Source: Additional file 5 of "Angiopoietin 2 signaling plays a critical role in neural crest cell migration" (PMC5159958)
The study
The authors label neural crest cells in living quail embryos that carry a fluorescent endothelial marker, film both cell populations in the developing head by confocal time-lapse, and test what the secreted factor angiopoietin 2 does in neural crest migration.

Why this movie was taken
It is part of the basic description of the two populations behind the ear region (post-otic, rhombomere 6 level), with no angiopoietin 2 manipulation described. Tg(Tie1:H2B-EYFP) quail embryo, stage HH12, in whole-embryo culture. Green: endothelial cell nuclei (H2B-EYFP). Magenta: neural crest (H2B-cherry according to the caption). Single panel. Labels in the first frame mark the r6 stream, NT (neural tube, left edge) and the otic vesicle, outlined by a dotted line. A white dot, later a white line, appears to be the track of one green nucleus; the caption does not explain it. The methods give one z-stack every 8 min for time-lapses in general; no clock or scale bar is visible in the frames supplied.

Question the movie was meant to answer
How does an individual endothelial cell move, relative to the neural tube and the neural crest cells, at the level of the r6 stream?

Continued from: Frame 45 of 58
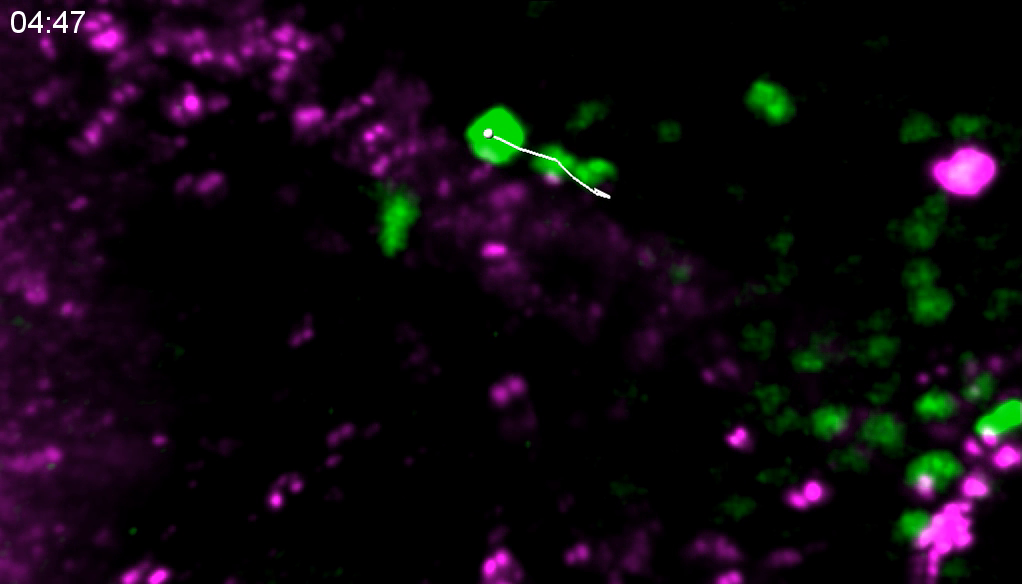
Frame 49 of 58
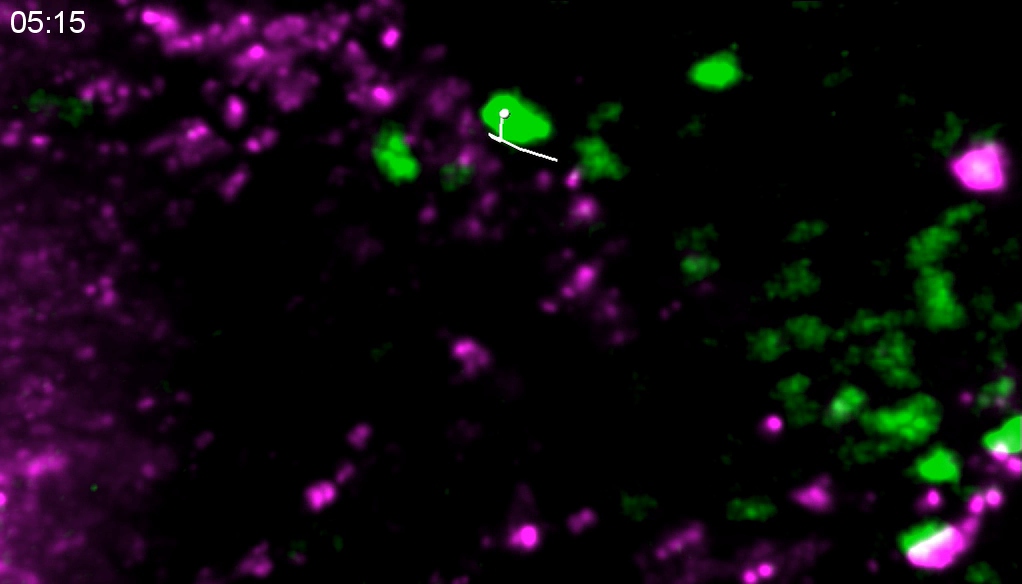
The marked endothelial cell's long retreat toward the neural tube ends, and it mostly holds position, edging outward until 5:01. Its track then jumps toward the ear, away from the stream it has been following, by 5:08. The H2B-EYFP nucleus itself shifts less than the tracking point and narrows as it does so, so only part of the jump looks like migration. By 5:15 it is elongated outward. With no chromatin plate or daughters after 28 minutes, the mitotic rounding I raised earlier looks unlikely. Repolarisation fits better, although a neighbour overlapping it would also lengthen the signal.

That outer neighbour gathers into one body against the marked nucleus by 4:54 and remains close until 5:08; a separate endothelial signal lies farther out at 5:15. It closes up from the outer side as the retreat is already ending, so it follows the cell and does not block its path inward; nuclei cannot show whether they adhere.

A third endothelial nucleus on the neural tube side also shifts sideways, partly with local tissue drift. Another, outside the stream, moves inward after 5:08, so endothelial cells still act individually. Distally, the crest clump becomes compact and again overlaps endothelial signal.

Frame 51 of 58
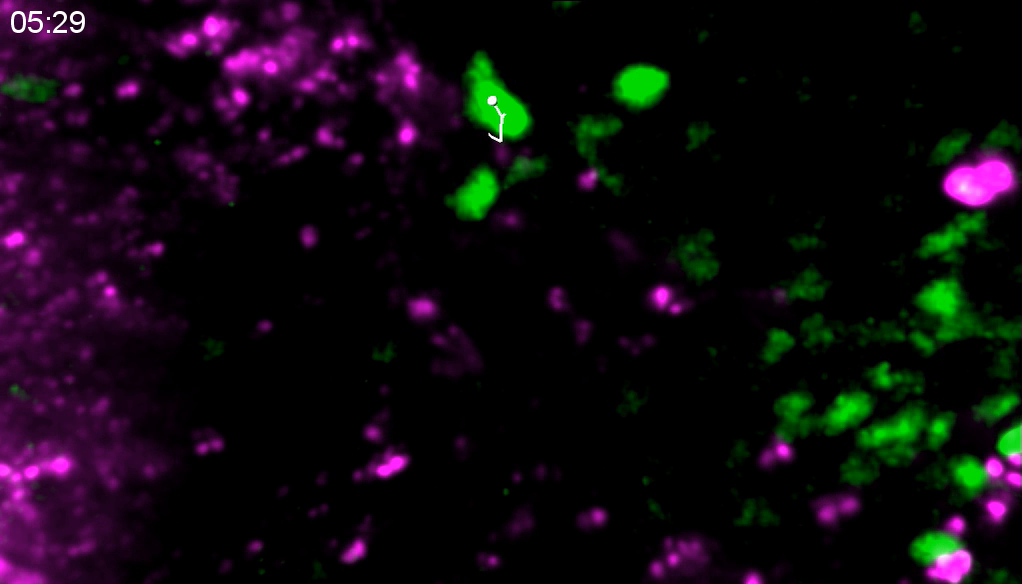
The marked endothelial cell still makes no outward headway. Its nucleus had lengthened away from the neural tube, but by 5:22 it has narrowed and turned obliquely toward the ear and the neural tube, and by 5:29 it has a tapered end pointing that way. It barely moves at first, then takes one small step in the same direction. My reading of the 5:15 elongation as outward repolarisation now looks wrong; probably the cell is trying a new heading off the stream, though an overlapping second nucleus could also give the taper.

Its endothelial neighbours are far more active. The bright one on the neural tube side moves outward, mostly after 5:22, and draws level with it, with a fainter one moving alongside. The bright one outside the stream keeps migrating inward. These opposite movements rule out shared drift and bring the cells closer, perhaps toward assembly, though no joining is visible.

Distally, the large crest nucleus becomes two-lobed from 5:22, from division or from a second nucleus coming alongside.

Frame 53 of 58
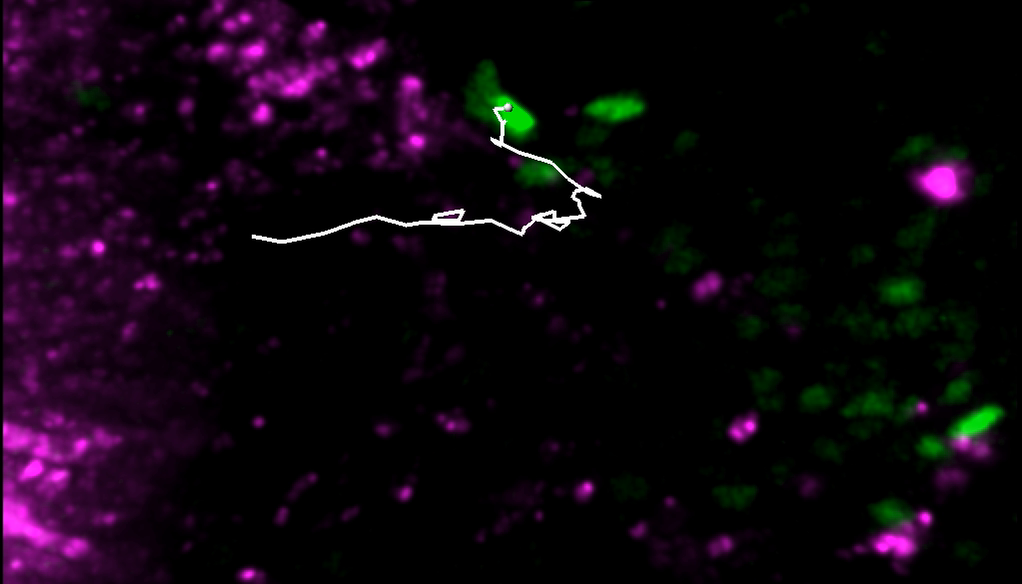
The marked endothelial cell turns slightly outward by 5:36, so the new heading toward the ear and neural tube is not sustained. Its nucleus shifts less than the tracking point and keeps its earward taper, which makes this weak evidence of renewed migration. Its neighbours still move independently: the one on the neural tube side, if its identity is right, makes a long outward step past the marked cell and lengthens that way, while the one outside the stream continues inward. Nearby crest barely moves.

The distal crest nucleus loses its two-lobed shape, making the division I considered less likely than transient overlap.

The current frame repeats the 5:36 arrangement at a smaller scale, so it adds no movement, only the complete track. The path shows a mainly outward journey broken by pauses and short reversals, then a turn that gives back about a quarter of the outward gain while the cell stays on the otic side of the stream. This suggests repeated repolarisation within a permissive region, although possible nucleus switches and drift make individual turns uncertain.

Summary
Neural crest cells leave the hindbrain and migrate past the otic vesicle as the r6 stream. Mesoderm-derived endothelial precursors move individually through the same mesenchyme. H2B-EYFP and H2B-cherry show where nuclei go, but not protrusions, vessel walls or guidance signals. Many crest spots in the stream are narrower than the endothelial nuclei, so they may not all be whole nuclei.

The marked endothelial cell starts near the neural tube, on the edge of the stream away from the ear. In the first 28 minutes it migrates outward faster than the crest beside it and crosses to the otic edge. It then stalls while crest overtakes it. From about 1:10 to 4:12 it alternates pauses, outward bursts and short reversals, notably near 1:17–1:24 and 2:41–2:55. It is farthest out around 4:12, then retreats along the otic edge until 4:47, pauses and shifts toward the ear by 5:36, still well outward of its start. Crest beside it keeps moving outward during the retreat, so tissue drift does not explain it.

Meanwhile the stream's crest signal, strong at the start and again around 2:34–3:09, falls from about 3:23 to a minimum near 4:54. Distal endothelial nuclei are most conspicuous from 5:15, and several endothelial cells shift independently of one another.

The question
The movie answers this partly. The endothelial cell moves alone in a stop-and-go, bidirectional way: mainly away from the neural tube, with the crest, for about four hours (frames 4–40), then back toward it while crest still streams outward (frames 40–45), losing about a third of its outward gain. It travels across and along the stream without being carried by it, since it outpaces crest beside it (frames 4–8), is passed by crest (frame 14) and twice reverses while crest continues outward (frames 14–16 and 40–45). The complete track is in frame 53. Abutting nuclei (frames 29–40) make some turns possible tracking switches, depth is unresolved, and one cell cannot represent its population: the study's captions say endothelial cells at this level generally move toward the neural tube, and the cell followed in its other H2B-cherry r6 movie does so. Neither cause nor leader–follower order is shown.

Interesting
1. Endothelial cells move in opposite directions and close on the marked cell between 5:15 and 5:36. This could be early vessel assembly, or chance. The movements are fairly certain, their meaning is not. Membrane-labelled endothelial cells followed for longer, with VE-cadherin staining, would test it; local VEGF inhibition would test whether neural tube VEGF drives the retreat.

2. Crest signal along the stream thins from 3:23 to 4:54, but distal endothelial signal rises clearly only after 5:08. Bleaching alone is unlikely, because crest signal at the neural tube strengthens over the same time. Crest may vacate a corridor that endothelial cells occupy later, but the delay does not favour a direct link, and the late rise coincides with a jump in neural tube signal, so focal change is possible, as is rising Tie1 reporter expression. I am unsure; counts in full z-stacks, with crest ablation to test dependence, would help.

3. Distal crest signal breaks into lobes and beads over endothelial nuclei, which reversibly change shape (2:41–4:47). This could be crest death with engulfment, or live cells squeezing past one another. The shape changes are moderately certain, engulfment is speculative. Live caspase reporters, TUNEL and high-resolution membrane imaging would distinguish them.

